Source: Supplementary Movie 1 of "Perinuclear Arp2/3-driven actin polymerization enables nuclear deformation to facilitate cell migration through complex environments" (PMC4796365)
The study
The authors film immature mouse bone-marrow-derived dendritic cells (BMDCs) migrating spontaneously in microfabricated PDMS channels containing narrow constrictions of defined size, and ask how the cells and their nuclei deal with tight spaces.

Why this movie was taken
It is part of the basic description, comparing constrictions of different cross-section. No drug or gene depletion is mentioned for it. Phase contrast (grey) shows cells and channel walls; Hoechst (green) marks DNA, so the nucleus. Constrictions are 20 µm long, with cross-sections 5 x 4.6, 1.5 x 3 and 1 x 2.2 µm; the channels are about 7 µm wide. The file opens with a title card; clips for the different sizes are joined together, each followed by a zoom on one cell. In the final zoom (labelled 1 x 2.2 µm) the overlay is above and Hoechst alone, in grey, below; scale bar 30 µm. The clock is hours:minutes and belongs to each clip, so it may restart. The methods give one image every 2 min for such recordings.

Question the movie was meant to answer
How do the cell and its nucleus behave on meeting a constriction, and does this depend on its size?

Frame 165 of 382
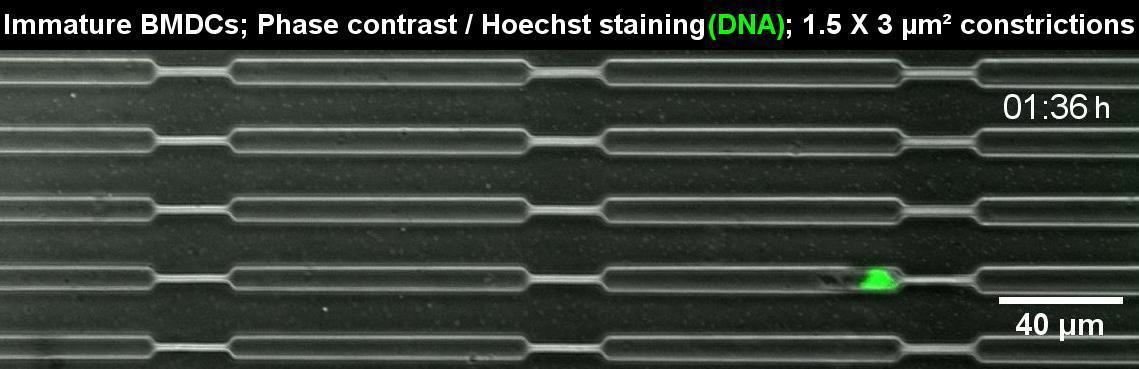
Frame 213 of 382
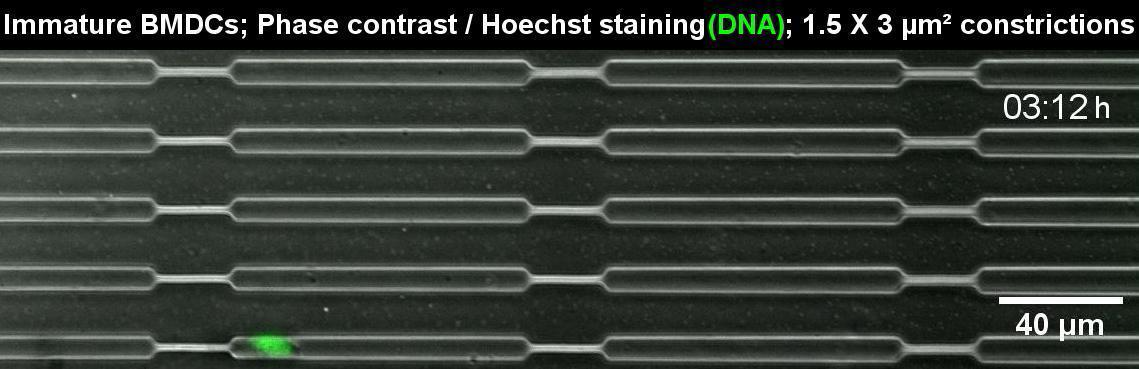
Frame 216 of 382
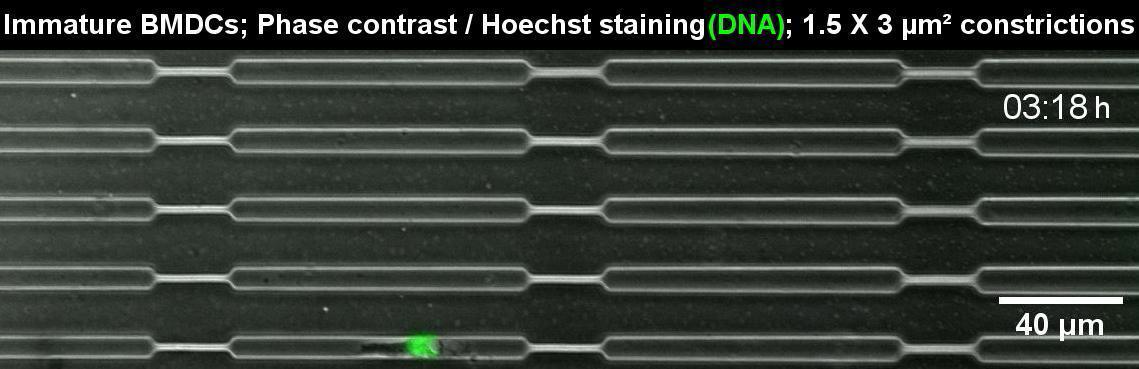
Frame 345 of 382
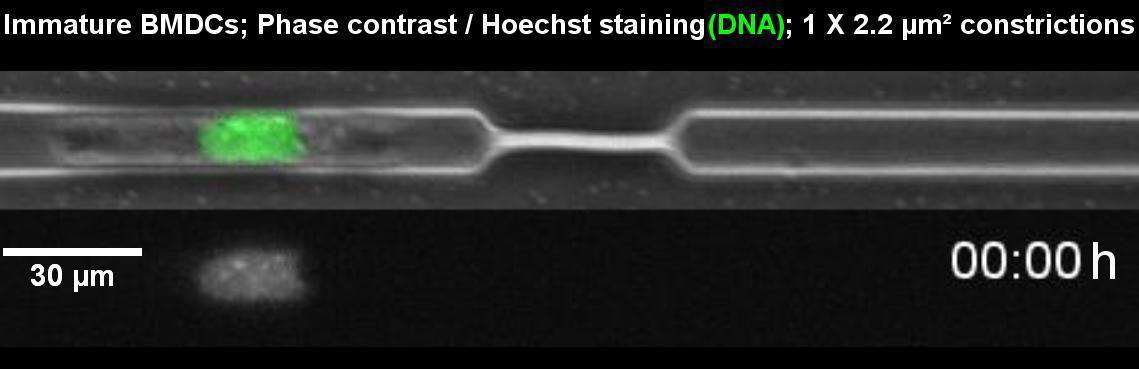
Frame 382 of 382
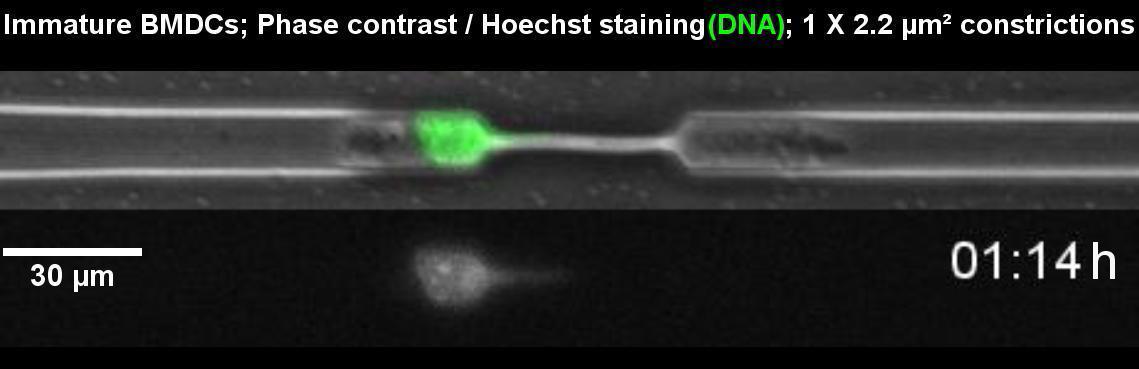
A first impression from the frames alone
The DNA tongue enters, withdraws and re-enters to about the same depth. Seen: the Hoechst tongue is inside the opening at 00:30, reduced to a nub at about 00:50-00:52, and back by 01:14. Its tip reaches nearly the same depth both times, about 9 µm scaled to the 20 µm passage, less than half its length. Established: the nucleus is a deformable body whose lamina and chromatin can recoil. Inference: a repeated stopping depth suggests a set limit (force balance, lamina strain or chromatin tethering) and not slow creep that would eventually finish. Two excursions cannot prove a limit.

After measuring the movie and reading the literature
Stuck nucleus retreats, then retries; no shared limit
In a gap too narrow for it, one dendritic cell's nucleus pushes in a thread of DNA, pulls back and pushes in again to a depth that is similar on average but variable, while other nuclei stop shallower and one goes right through to the far end, so the movies show no stopping depth shared between cells.

What cannot be tested comes first. No movie gives force, or actin in this cell, and none perturbs lamin or Arp2/3 at 1 um, so the cause of the behaviour stays open. My first explanation also failed a check described below.

A dendritic cell facing a 1 x 2.2 um passage usually gets its front through but not its nucleus. In the last close view of Supplementary Movie 1 a thin DNA tongue enters, stays 8-10 um deep for half an hour, shrinks to 2 um at 00:48 and returns. Steady total Hoechst and drift correction rule out the simple artefacts. Mean depth is the same in both excursions, about 9 um, which favours the first reader. But the second pauses near 5.5 um, peaks at 10.9 um, drops to 7.4 um and is rising when the clip ends; its scatter is larger, and it exceeds the first at three of four thresholds. 'About the same depth' is fair for the average, not for an end point.

Is there a set limit? Four nuclei at this passage size had a measurable tongue. Their greatest depths all differ, and one, in movie s5, stalled two thirds of the way, then reached the exit and later withdrew completely. Its advance came before the following cell touched it. This excludes a shared ceiling among these four. It does not exclude a limit private to the zoom cell's nucleus. Of two cells that re-entered, one repeated its mean depth and one did not.

Does the whole cell drive it? At the zoom cell's withdrawal the nuclear body, cell front and cell rear all shift backward, then recover. Yet during the first half hour the front advanced about 13 um while the tongue stayed still, and over all frames the correlation is only 0.31. In two wide-field cells the tongue shrank without front retreat. So the co-movement is seen in one event, and a changing force balance is an inference at about even odds.

The paper shows one tongue and retreat at 1 um (Supplementary Fig. 1E), stalling times (Supplementary Figs 1H and 2F), and argues that actin against an elastic lamina sets the deformation reached. I found no re-entry trace in Figs 1-5 or Supplementary Figs 1, 2 and 11. Back-and-forth nuclear attempts are already described in a cancer cell (PMC5896979).

Verdict: withdrawal and re-entry are real in this cell; a set limit is not supported. What is new is one detailed trace, of low interest.

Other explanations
1. A limit private to each nucleus (lamina strain, chromatin tether), about 25%. For: flat 30 min plateau while the cell front advances ~13 um; equal mean depth in both excursions of this cell. Against: larger scatter and overshoot at three of four thresholds; the other re-entering cell reached 4.6 um, then 3.0 um (6.1 then 4.6 at the loosest threshold); s5 plateau was passed. The zoom cell alone does not exclude it.
2. Local channel geometry or friction, about 15%. Width along the passage was not resolvable. The 5.5 um ledge and variable depth argue mildly against.
3. Slow creep that would finish, about 5%. No slope in 30 min here; but s5 plateau drifts forward slightly (457 to 465 px) before its jump, which speaks for it.
4. Artefact, under 5%. Drift removed, Hoechst total flat, outline moves in phase contrast. Focus may shift the tip by about 1 um (estimate).

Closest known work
Nearest outside paper: PMC5896979 (opened), cancer cells in constrictions; one cell 'moved back and forth as it struggled to pass', a failed then a successful attempt. Same: repeated nuclear entry. Differs: other cells and device, no tongue depth.
PMC4796365 (source, opened): same cells, single tongue and retreat (Supp Fig. 1E) and the elastic/viscous account.
PMC11338266 (opened): unsuccessful nuclear attempts frequent in the narrowest channels, no specific threshold width; cancer cells in soft gel.
PMC8177636, PMC7175345, PMC12867410: abstracts only.
Left as new: a frame-by-frame depth trace of two excursions in one dendritic cell.

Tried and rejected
Rejected: my own first claim that tongue depth generally follows the cell outline (r 0.31 overall, 0.10 in the first excursion; a check: two wide-field withdrawals without front retreat). Also rejected: queue pushing as the cause of the s5 jump (follower not yet in contact; LifeAct outline, 4 min sampling); the raw 30 um bar; matching the zoom cell to a wide-field cell (no timing match by eye).
Not counted: faint red in the s5 wide-field overlay (possible LifeAct bleed); tongue rows in frames 347-350, before a tongue exists; front outlier at 01:12. Wide-field depths are coarse (about 4 px/um) and threshold-dependent; the front in cell y=353 is noisy.

